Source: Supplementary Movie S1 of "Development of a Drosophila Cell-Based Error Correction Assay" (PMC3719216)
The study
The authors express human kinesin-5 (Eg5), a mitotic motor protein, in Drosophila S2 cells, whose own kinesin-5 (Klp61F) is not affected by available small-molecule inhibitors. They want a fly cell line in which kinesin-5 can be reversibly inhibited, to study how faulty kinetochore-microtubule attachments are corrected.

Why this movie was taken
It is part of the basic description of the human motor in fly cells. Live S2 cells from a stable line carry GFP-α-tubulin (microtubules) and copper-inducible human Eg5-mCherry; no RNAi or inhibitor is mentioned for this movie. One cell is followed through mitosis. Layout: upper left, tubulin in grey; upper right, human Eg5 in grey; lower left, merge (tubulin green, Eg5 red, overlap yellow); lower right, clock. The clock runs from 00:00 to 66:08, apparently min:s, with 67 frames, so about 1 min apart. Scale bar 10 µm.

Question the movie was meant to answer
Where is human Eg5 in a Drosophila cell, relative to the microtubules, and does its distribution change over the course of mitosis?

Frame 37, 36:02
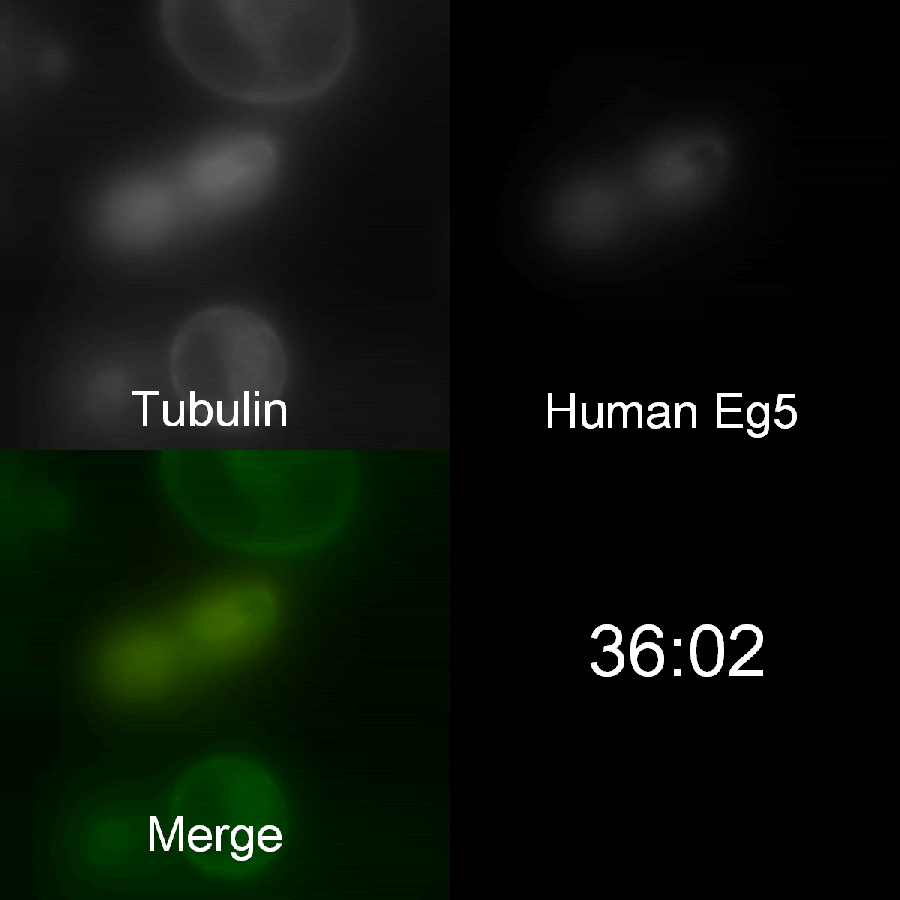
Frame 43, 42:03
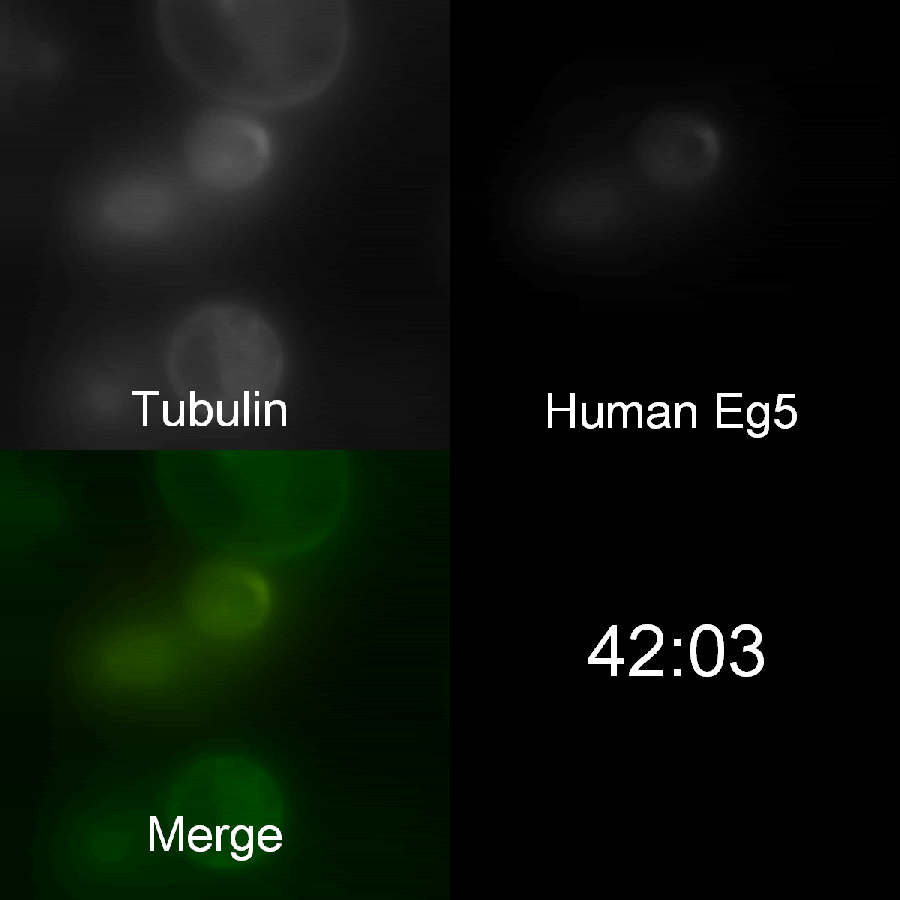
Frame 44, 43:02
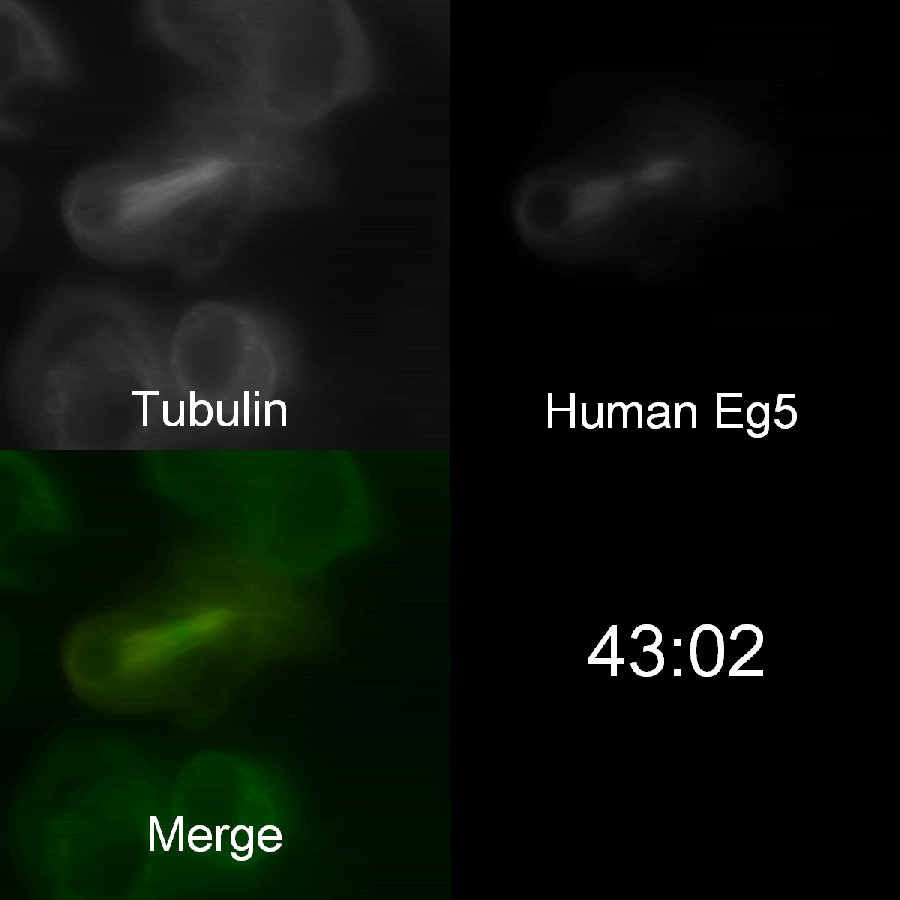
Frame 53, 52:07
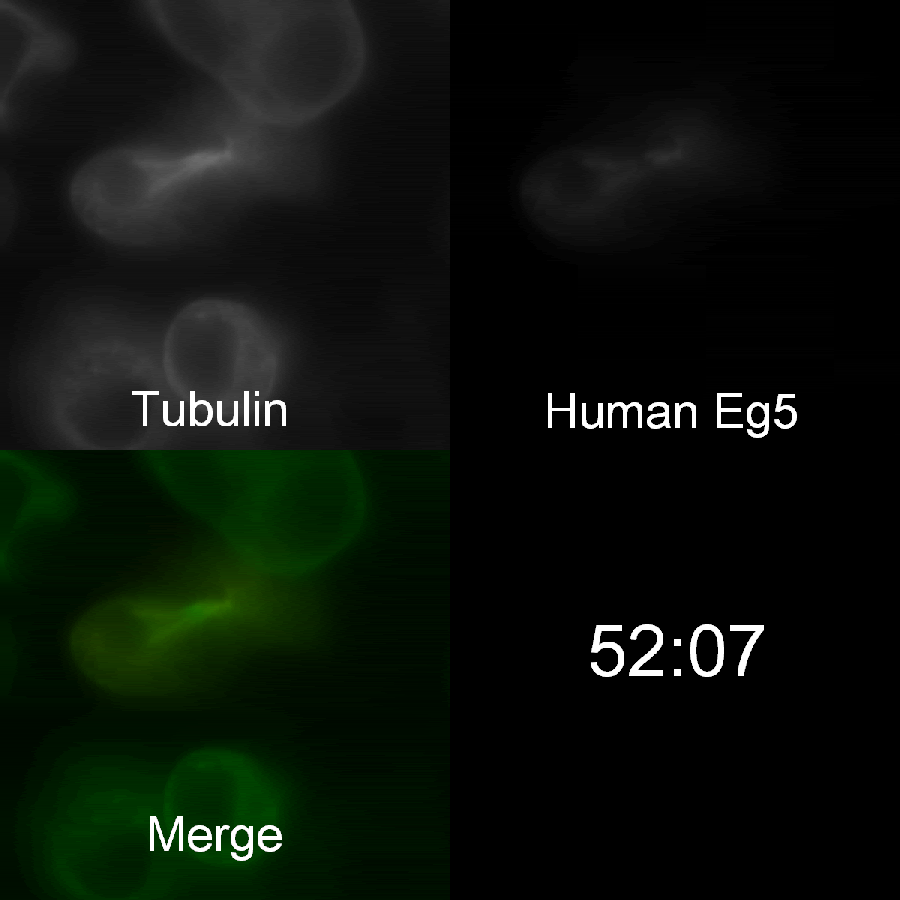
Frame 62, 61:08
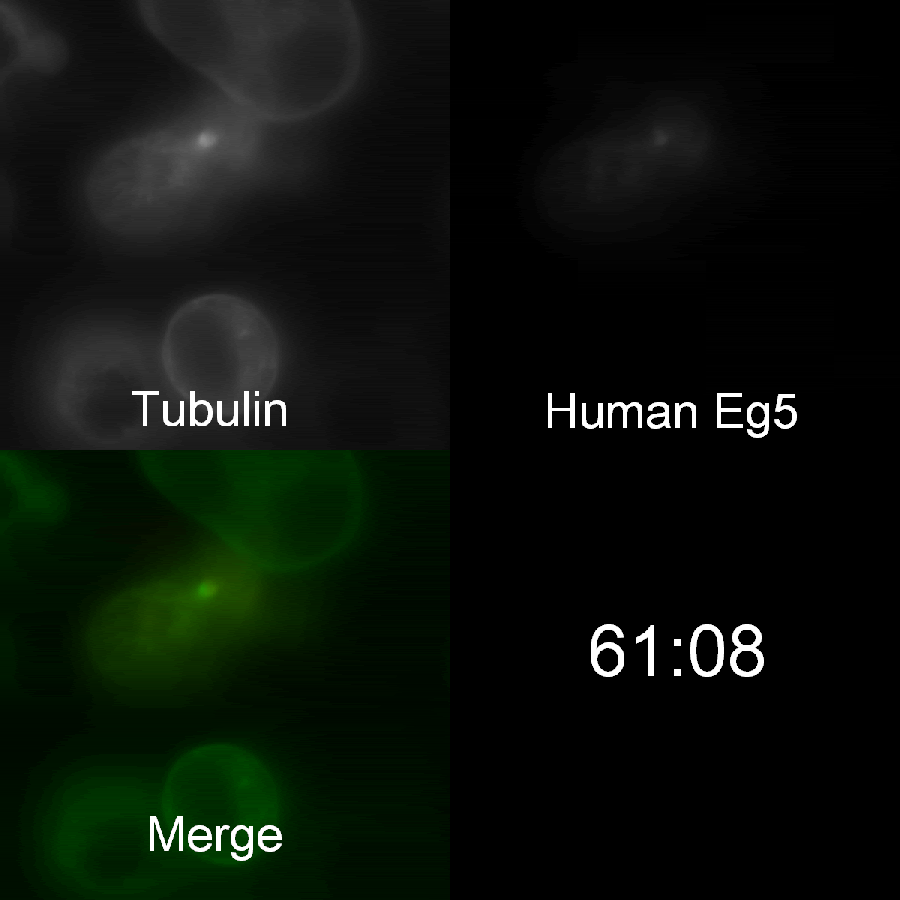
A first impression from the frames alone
Human Eg5 sits on both flanks of the central spindle but is sparse at its tubulin-rich middle. Seen: from 43:02 Eg5-mCherry forms two streaks separated by a gap where tubulin stays strong. The gap persists as the bundle narrows, and my notes record the same gap in a second cell of this line. Established: kinesin-5 walks toward plus ends and crosslinks antiparallel microtubules, so enrichment at the overlap would be the simple expectation. Inference: midzone crosslinkers such as Feo or Pavarotti may exclude the motor, or the human protein may lack a fly-specific cue for the overlap. The middle may therefore elongate with little human Eg5, using native Klp61F or other motors.

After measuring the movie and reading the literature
Human motor Eg5 thins out mid-spindle after anaphase
In all three dividing fly cells that could be followed past anaphase, human motor Eg5 coats both halves of the microtubule bundle between the daughters but is reduced by roughly 20-70% in its middle 2-5 micrometres, where microtubule signal stays strong; the cause was not tested.

The tests that would settle the cause cannot be run here: there is no Feo marker or depletion, no photobleaching and no control mCherry microtubule binder. What can be settled is whether the gap exists.

It does, in 3 of 3 cells that reach anaphase. A plus-end-directed motor that crosslinks antiparallel microtubules might be expected to gather where the half-spindles overlap. Instead, from 43:02 in S1, human Eg5 forms two streaks with a deficit between them. There Eg5 is 56-73% of its flank level in frames 44-53 while tubulin is 100-112%. A separate ridge trace agrees, and shows the dip fading by frame 55. The gap is about 2-3 um wide; panel offset is under 0.1 um, and the spindle is unsaturated. It is a reduction, not absence. In S2 Eg5 falls to 32-58% with tubulin at 85-115%; in S6 to 45-78% with tubulin at 99-120%.

Some measurements count against an anaphase-specific exclusion. The metaphase equator of S1 is already at 53%, as deep as the later gap. S2 refills from 32% to 58%. Other measurements count for it: S2 is deeper in anaphase than in metaphase (32% against 61%), and S6 deepens from 78% to 45%. Late in S1 the brightest Eg5 lies 0.5-1.4 um to one side of the tubulin peak, which refines the paper's 'localized at the midbody'.

S6 weakens the reader's suggestion that native Klp61F is at work in the middle. That cell was treated with Klp61F RNAi, lost bipolarity when Eg5 was inhibited, and after washout divided with the gap. It is one cell, after drug treatment, with unmeasured residual Klp61F.

The best inference, at about 50%, is partial exclusion by the Feo-organised overlap. The nearest paper opened, the Anaphase B review, says Feo partially restricts kinesin-5 from the fly-embryo midzone, with overlaps of 2-3 um. Persistence of the metaphase pattern (about 30%) and poor access for any tagged binder (about 10%) remain open.

The paper's text says Eg5 'remained on midzone microtubules', yet Figure 1B at 45:07 displays the two streaks without comment. What is left as new is a measured gap for the human motor in S2 cells, including one Klp61F-RNAi cell: a new case of a known kind. The next test is gap depth and Eg5 recovery after bleaching, with and without Feo, beside an unrelated mCherry binder.

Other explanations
1) Persistence of the pole-biased metaphase pattern, with slow loading of newer plus-end segments: about 30%, alone or combined. For: equator already poor in metaphase in S1 (0.53) and S2 (0.61); partial refilling late in S1 and S2. Against: deepening after anaphase in S2 and S6; lasts 9 min or more in S1 and about 10 min in S2. Needs FRAP. 
2) Poor access or crowding in the dense overlap for any bulky tagged binder: about 10%. No evidence against; control absent. 
3) Competition from Klp61F: about 4%. Against: gap of 0.45-0.49 at frames 41-43 in the S6 cell, but this is 1 of 1 cell, residual Klp61F was not measured in it, and it had been through STLC, remnants of which could alter Eg5 binding. 
4) Human motor lacks a fly cue: about 4%. Against: fly kinesin-5 is itself described as partly restricted, though in embryos. 
5) Artefact of registration, saturation, bleaching or focus: about 2%, measured and rejected. Tubulin-only ratio effect: rejected, since absolute Eg5 falls.

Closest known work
Nearest opened: PMC5192431, Anaphase B review. Same: in fly embryos Feo partially restricts kinesin-5 at the anaphase midzone and more binds when Feo dissociates. Differs: native Klp61F in embryos, described as along the entire bundle. The primary paper it cites (Wang et al. 2015, Mol Biol Cell) was not found in the search, so its profile is known only through the review. PMC8098747 (opened): human cells; EG5 stays on midzone microtubules after PRC1 depletion; passages read give no flank pattern. PMC3080273 (opened): S2 anaphase B; passages returned give no kinesin-5 midzone profile. PMC1894651 (not opened; listing): Polo, Feo and Klp3A at the midzone in fly cultured cells. PMC6043910 (not opened; abstract): dense overlaps resist antibody staining. Papers on Eg5 in mammalian anaphase could not be opened, so a flank pattern of human Eg5 may already be in print. Left as new: the measured gap for human Eg5 in S2 cells, including 1 Klp61F-RNAi cell.

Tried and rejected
Misregistration, saturation, global bleaching and a tubulin-only ratio effect. Klp61F occupying the gap: weakened, not excluded, by one cell. Gap as purely an anaphase event: not supported in S1, where metaphase is as deep. Dating onset in S1: not possible, frames 31-43 blurred. First registration run failed on a library argument, redone. Guessed identifiers for Gable 2012, Cheerambathur 2008 and Sharp 1999 were not in the collection.

